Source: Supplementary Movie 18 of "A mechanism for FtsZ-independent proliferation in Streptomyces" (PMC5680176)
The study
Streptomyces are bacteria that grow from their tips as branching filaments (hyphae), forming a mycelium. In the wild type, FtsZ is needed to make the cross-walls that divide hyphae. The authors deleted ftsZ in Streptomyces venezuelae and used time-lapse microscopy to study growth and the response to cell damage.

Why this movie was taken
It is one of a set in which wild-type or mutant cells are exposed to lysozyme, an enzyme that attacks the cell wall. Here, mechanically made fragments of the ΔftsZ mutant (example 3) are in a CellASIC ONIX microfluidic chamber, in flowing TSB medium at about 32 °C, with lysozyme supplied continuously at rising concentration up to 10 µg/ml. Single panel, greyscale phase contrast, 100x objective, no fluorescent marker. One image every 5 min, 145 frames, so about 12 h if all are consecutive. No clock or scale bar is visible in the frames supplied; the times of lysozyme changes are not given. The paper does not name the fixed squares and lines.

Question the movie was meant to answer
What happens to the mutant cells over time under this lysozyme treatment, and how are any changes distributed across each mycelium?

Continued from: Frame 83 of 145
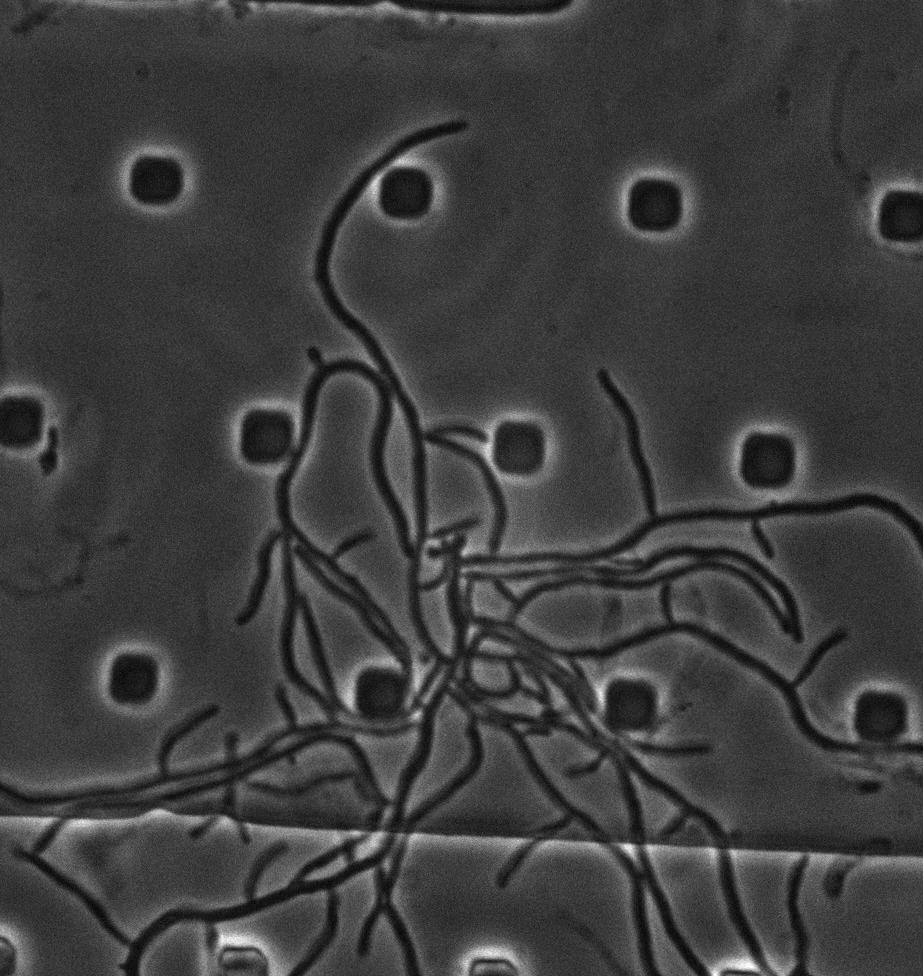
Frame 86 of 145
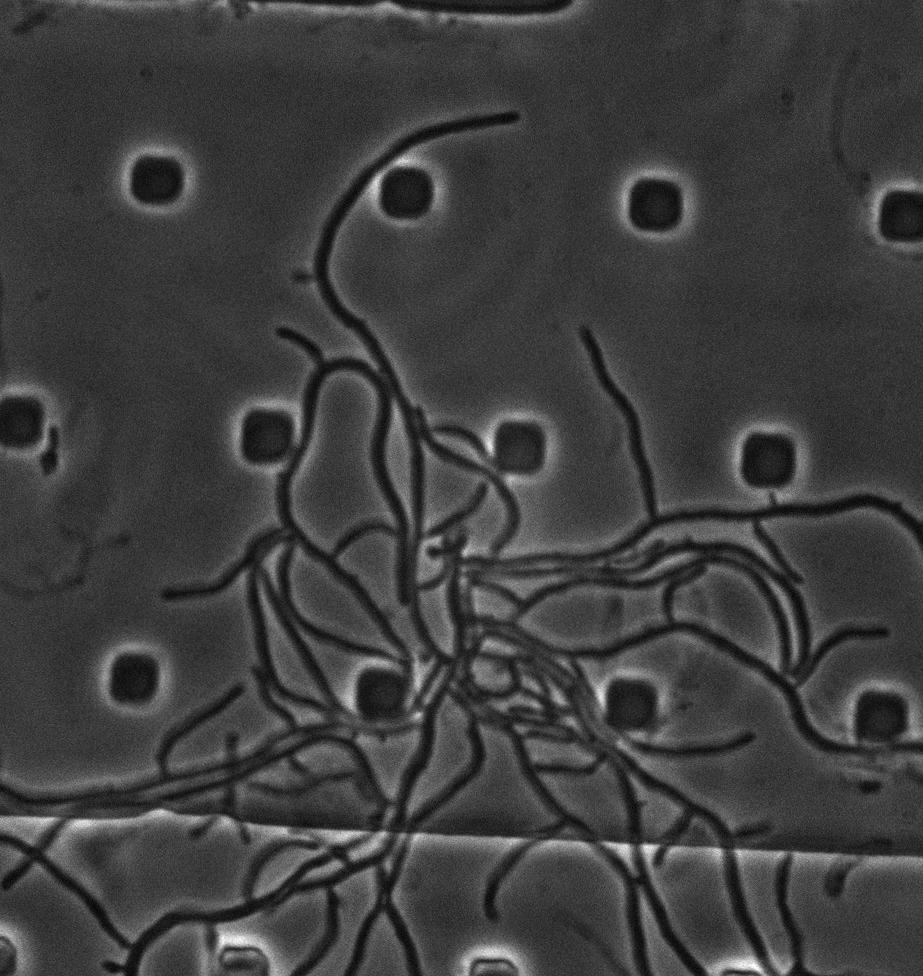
The mycelium is turning blocked tip growth into bending while its free tips keep extending. Left of the centre, several hyphae that converge near the pillar bow progressively outward and separate. Their tips are probably trapped against the pillar or the tangle, so newly inserted apical wall adds length that has to buckle. That needs turgor and a wall stiff enough to transmit the push, both evidence against serious lysozyme weakening here.

The upward tip, the looped hypha's tip and the branch from the upper right-hand hypha advance by similar amounts, so obstruction elsewhere does not visibly slow them. The shoulder branch becomes a clear tube. The upward hypha starts a new branch on the outside of its bend by frame 85, well behind the apex, and another stub lower down. The bridging branch reaches its neighbour and turns along it, so that contact is deflection rather than clear fusion.

Young and mature hyphae remain narrow and phase-dark, with no visible swelling or emptying.

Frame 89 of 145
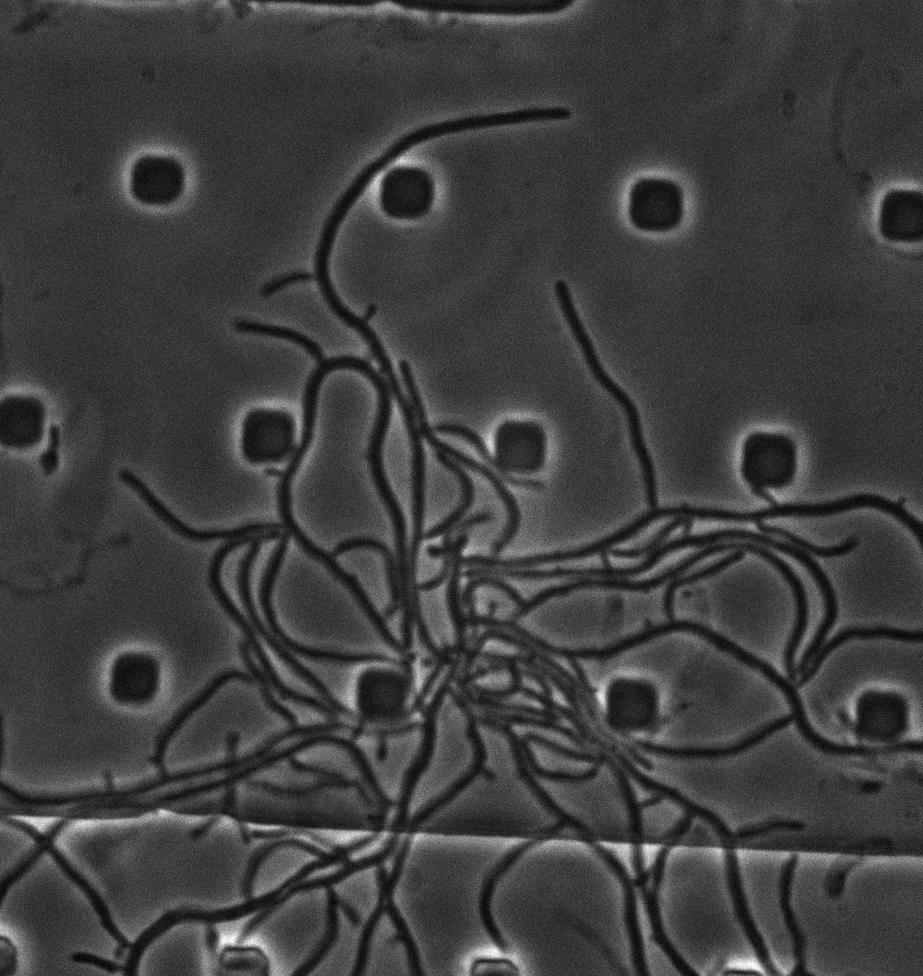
The mycelium's tips keep extending, and blocked ones are now loading its hyphae like compressed springs. The three bowed hyphae beside the left pillar arch further outward, and paired hyphae on the right also begin to bow, so buckling is no longer confined to one side. The left-going hypha swings abruptly upward between frames 88 and 89, faster than growth could reorient it; its base was probably pushed round by the arching hyphae, releasing stored bend.

The upward tip and the upper right-hand branch still gain similar lengths. The looped hypha's tip reaches the tangle, and the small arched branch beside it turns down along its neighbour. The bridging branch now projects beyond the hypha it had met, further evidence against fusion there.

The outer-bend branch on the upward hypha becomes a tube, while new stubs appear below the left pillar and on a lower-left hypha. Hyphae flex without kinking open, swelling or emptying, so the walls remain mechanically sound under any lysozyme present.

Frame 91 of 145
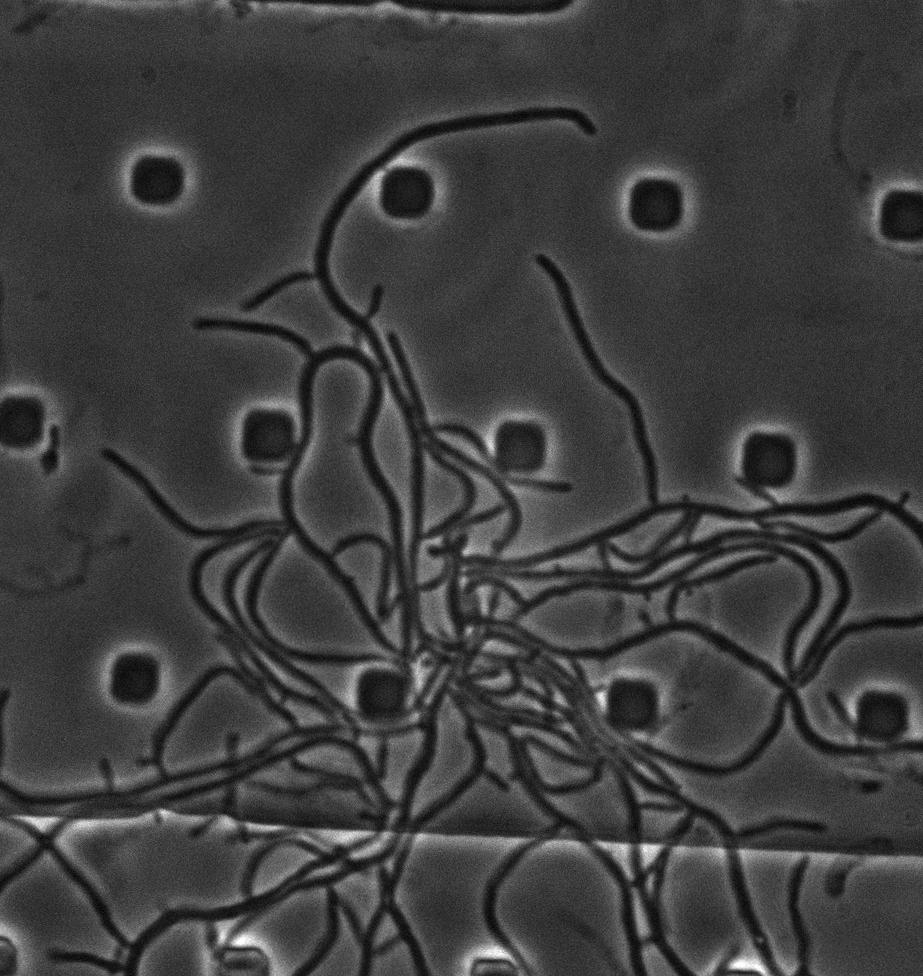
The mycelium's free tips are still extending, but two leading apices have changed direction with no visible obstacle nearby. The upward hypha begins to curve at its tip by frame 90 and is sharply hooked by frame 91, while the upper right-hand branch veers toward the opposite side. Because they turn in opposing directions, flow alone is an unlikely cause. Probably the DivIVA-organised growth zone has shifted off-axis, so wall is inserted unevenly around the apex. That could be ordinary wandering or early wall stress from lysozyme; bulging or stalling at these tips would favour stress. Both still gain length much like their neighbours.

Side branches on the upward hypha and beside the upper pillars lengthen, and a small new stub appears on the looped hypha's inner flank. Trapped hyphae on both sides bow further, and a lower right-hand one now sags strongly, so continued growth and turgor are still loading them. The hyphae stay phase-dark and tubular, without clear swelling or emptying.

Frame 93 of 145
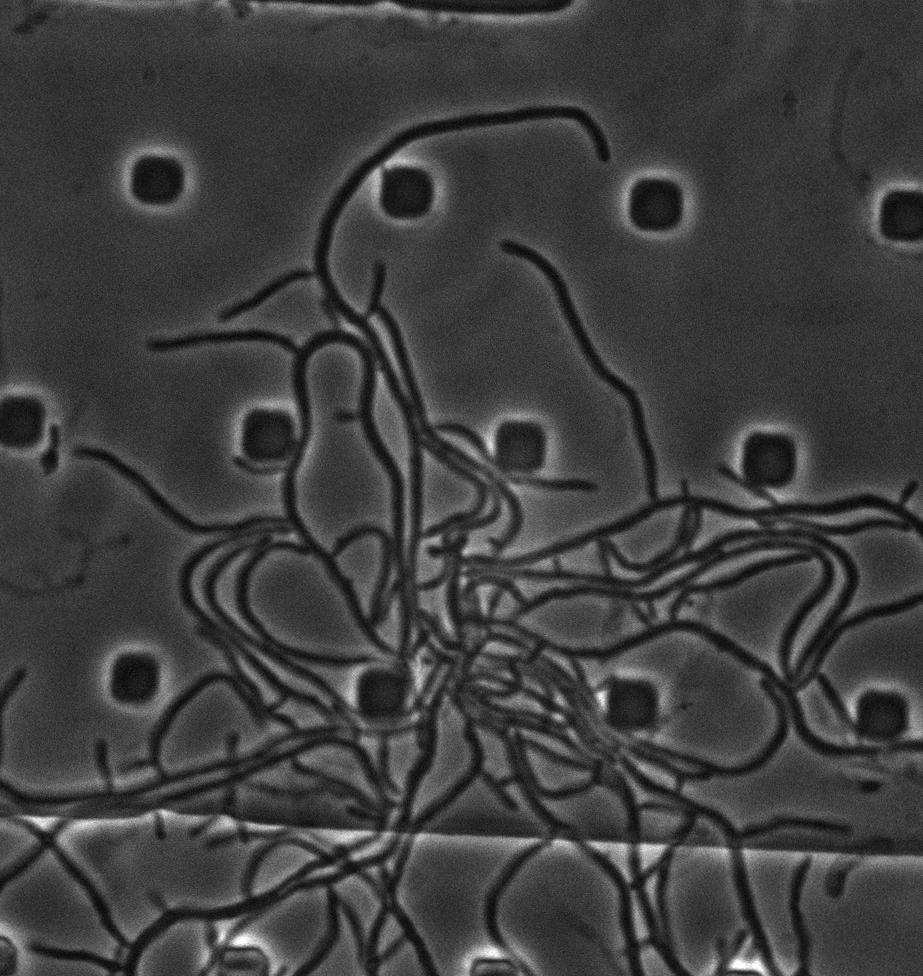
The mycelium's two turning leading tips pass the test set earlier: neither bulges nor stalls. The upward hypha's hook lengthens into a smooth arm, and the upper right-hand branch continues its turn away from it, both remaining narrow with gains comparable to other free tips. That favours steering, probably an off-centre growth zone, over failing tip wall, though mild lysozyme stress cannot be excluded.

The looped hypha's tip now seems trapped in the tangle. Its small inner stub, a natural mark on older wall, shifts back toward the loop's crown as the crown rises and the shoulder branch's base moves outward. Growth at the lodged tip is probably pushing the hypha backward. The stub also lengthens, so branching continues on loaded wall. On both sides, other trapped hyphae bow further, and the branch beside the upward hypha curves as it reaches it.

Side branches lengthen and a few new stubs appear on the lower-left hyphae. No visible hypha pales, balloons or empties, so neither mature flanks nor tips yet show wall failure.

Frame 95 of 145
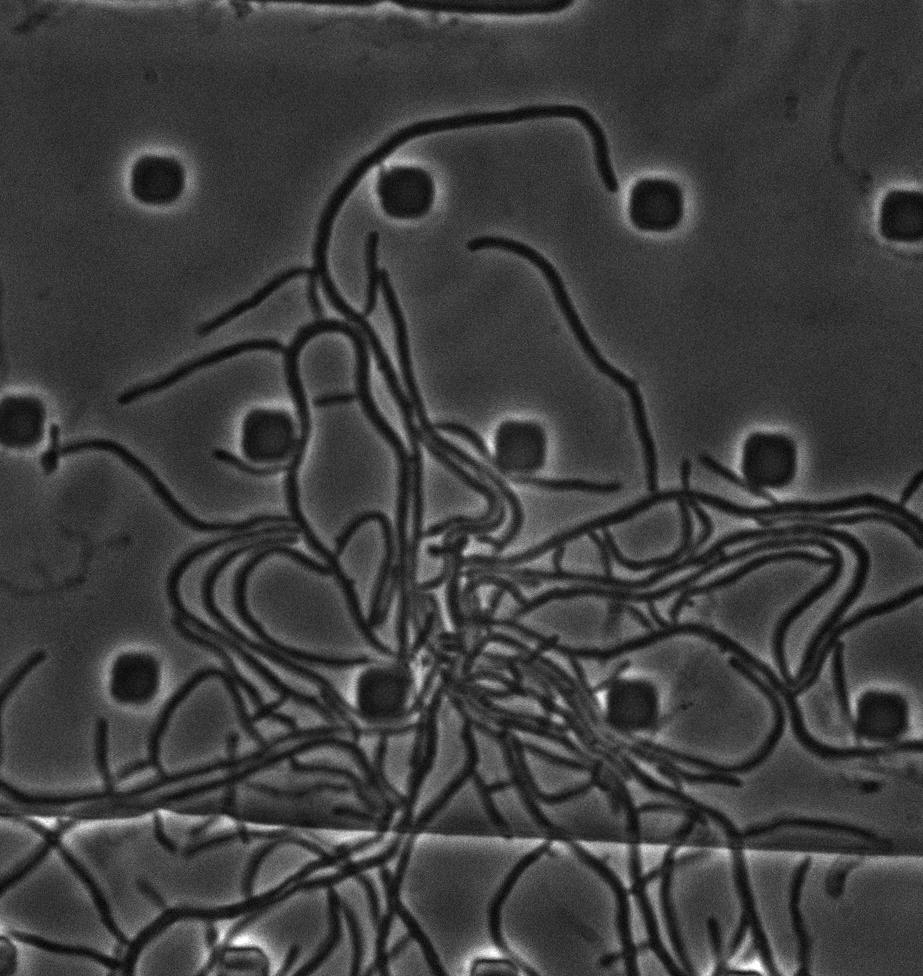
The mycelium is still converting tip growth into both new territory and mechanical strain. The two turning leaders gain similar lengths over these 10 min and stay narrow. The upward hypha's arm now runs toward a pillar, while the upper right-hand branch keeps curving the same way, its tip now starting to dip. Such sustained turning fits an off-centre growth zone better than random wandering.

The shoulder branch swings downward as it lengthens. Its mature wall moves too, so this is rotation rather than tip steering. The loop's rising, shifting crown probably turns its base; a neighbouring branch in the same flow does not swing. The inner branch is carried further toward the crown and nearly spans the loop, supporting backward pushing from the lodged end.

The branch that had curved against the upward hypha straightens and slides along it, so that contact was not fusion. Bowed hyphae on both sides arch further, and filaments in the central tangle shift. No clear swelling or emptying appears, so any lysozyme present has still not visibly breached the wall.

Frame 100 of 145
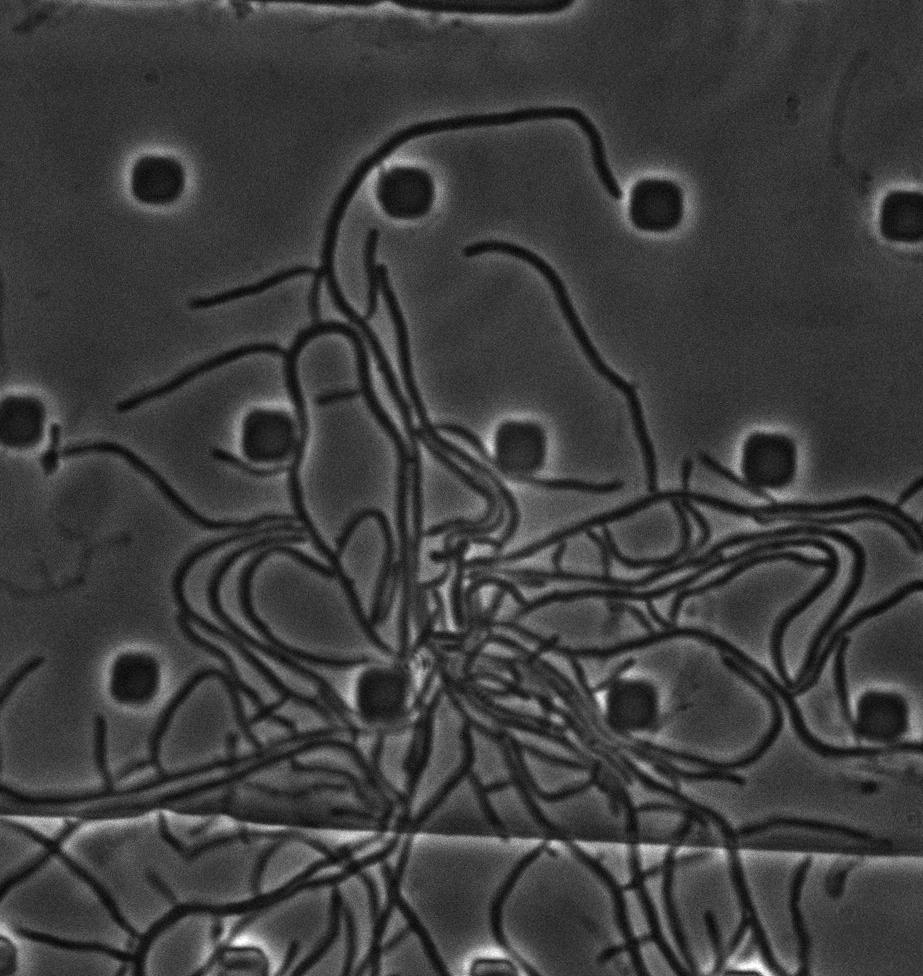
The mycelium has almost stopped growing, and it has done so everywhere at once. From about frame 95 to 100 (25 min), the two leading tips barely advance, although until now they gained visible length every 10 min; the shoulder branch, the inner branch and other young tips also stay nearly constant in length. Crowding cannot explain this, because the upper right-hand branch ends in open medium. A shared cause is likelier: lysozyme reaching an effective dose, or a turgor drop spreading through connected cytoplasm from a hidden rupture. Altered flow or temperature remains possible.

The remaining motion is mostly passive. The upward hypha's left branch swings without clearly lengthening, and the bowed hyphae at left draw slightly inward, as expected if tip-driven compression is easing. Central filaments shift, exposing a pale, granular patch, but overlap hides whether anything has leaked.

The hyphae remain narrow and dark, so arrest precedes any visible lysis. It also makes early wall stress more plausible for the leaders' turning than I had allowed.

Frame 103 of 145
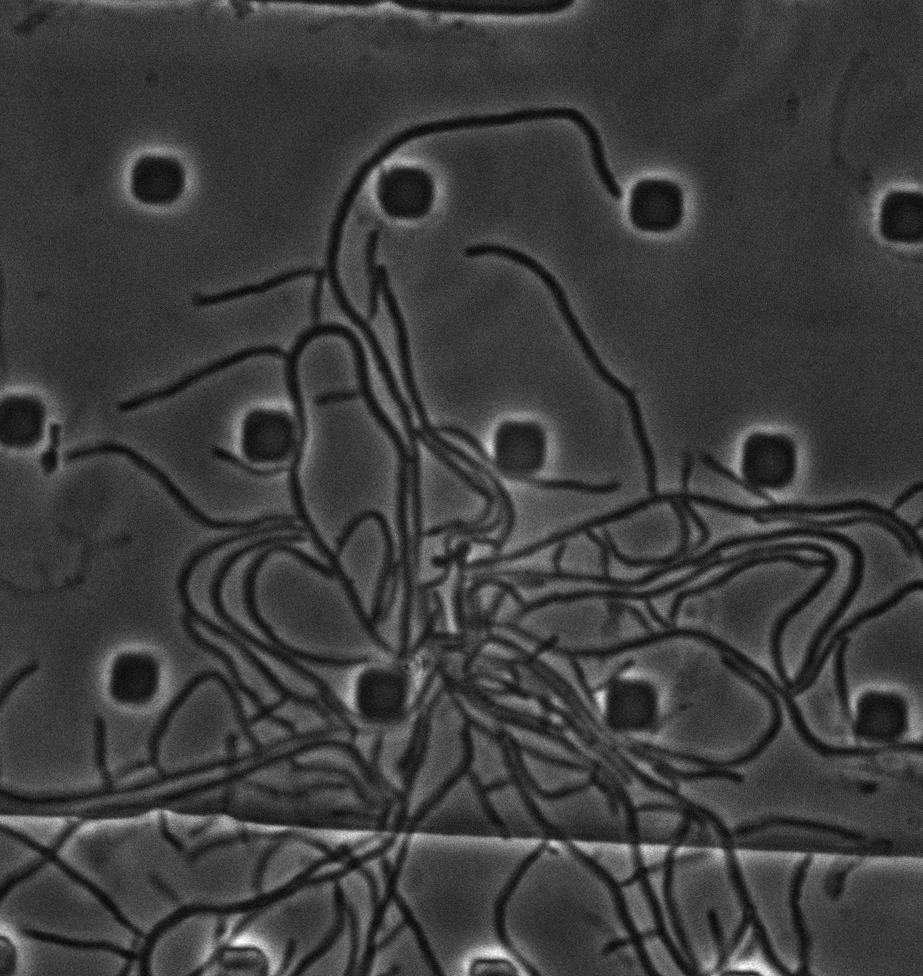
The mycelium stays arrested for these 15 min and now seems to be shrinking slightly, which points beyond a simple stop in wall synthesis. The two leading tips and the young side branches gain no visible length. The left-going hypha instead draws its tip back from the debris it was touching, leaving a clear gap by about frame 102, and the upward hypha's left branch ends slightly nearer its base. The bowed hyphae beside the left pillar also relax a little further inward.

A partial loss of turgor would explain both: the stretched wall recoils elastically and the push from trapped tips disappears. Such a loss could spread through cytoplasm undivided by cross-walls, but lysozyme acting everywhere, or an osmotic shift in the medium, would look similar. The hyphae look marginally paler, though slight defocus could contribute, and the pale gap among the central filaments remains ambiguous. No ballooning or clear rupture is visible, so the source of any leak is still hidden.

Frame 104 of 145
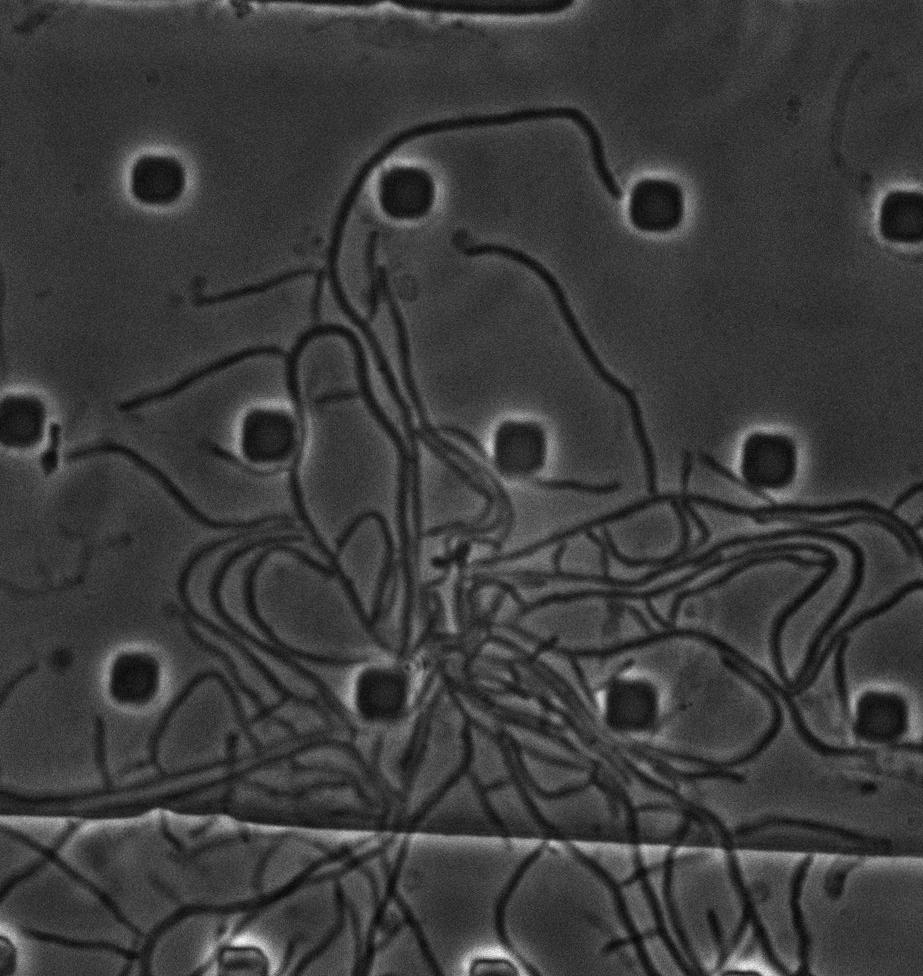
The arrested mycelium now fails at several young tips at once, the first visible breach of its wall. Within one 5 min interval, small rounded bodies appear at the end of the upper right-hand branch, at the tip of the upward hypha's left branch, and beside a tip at the far lower left. Fainter ones lie near other short branches. They are probably membrane-bound cytoplasm squeezed out through lysozyme-weakened wall. Newly made apical wall is expected to be the most vulnerable, and extrusion means some turgor remained, so the earlier turgor loss was at most partial.

Several side branches pale at the same time, including the inner branch of the loop and the ruptured left branch, probably as they lose contents. Yet the upward hypha, shoulder branch and left-going hypha keep dark, unbroken tips, and the upper right-hand branch stays dark behind its extruded body. Rupture has therefore not immediately emptied the connected filaments. A plug, internal membranes or simply too little time could explain that.

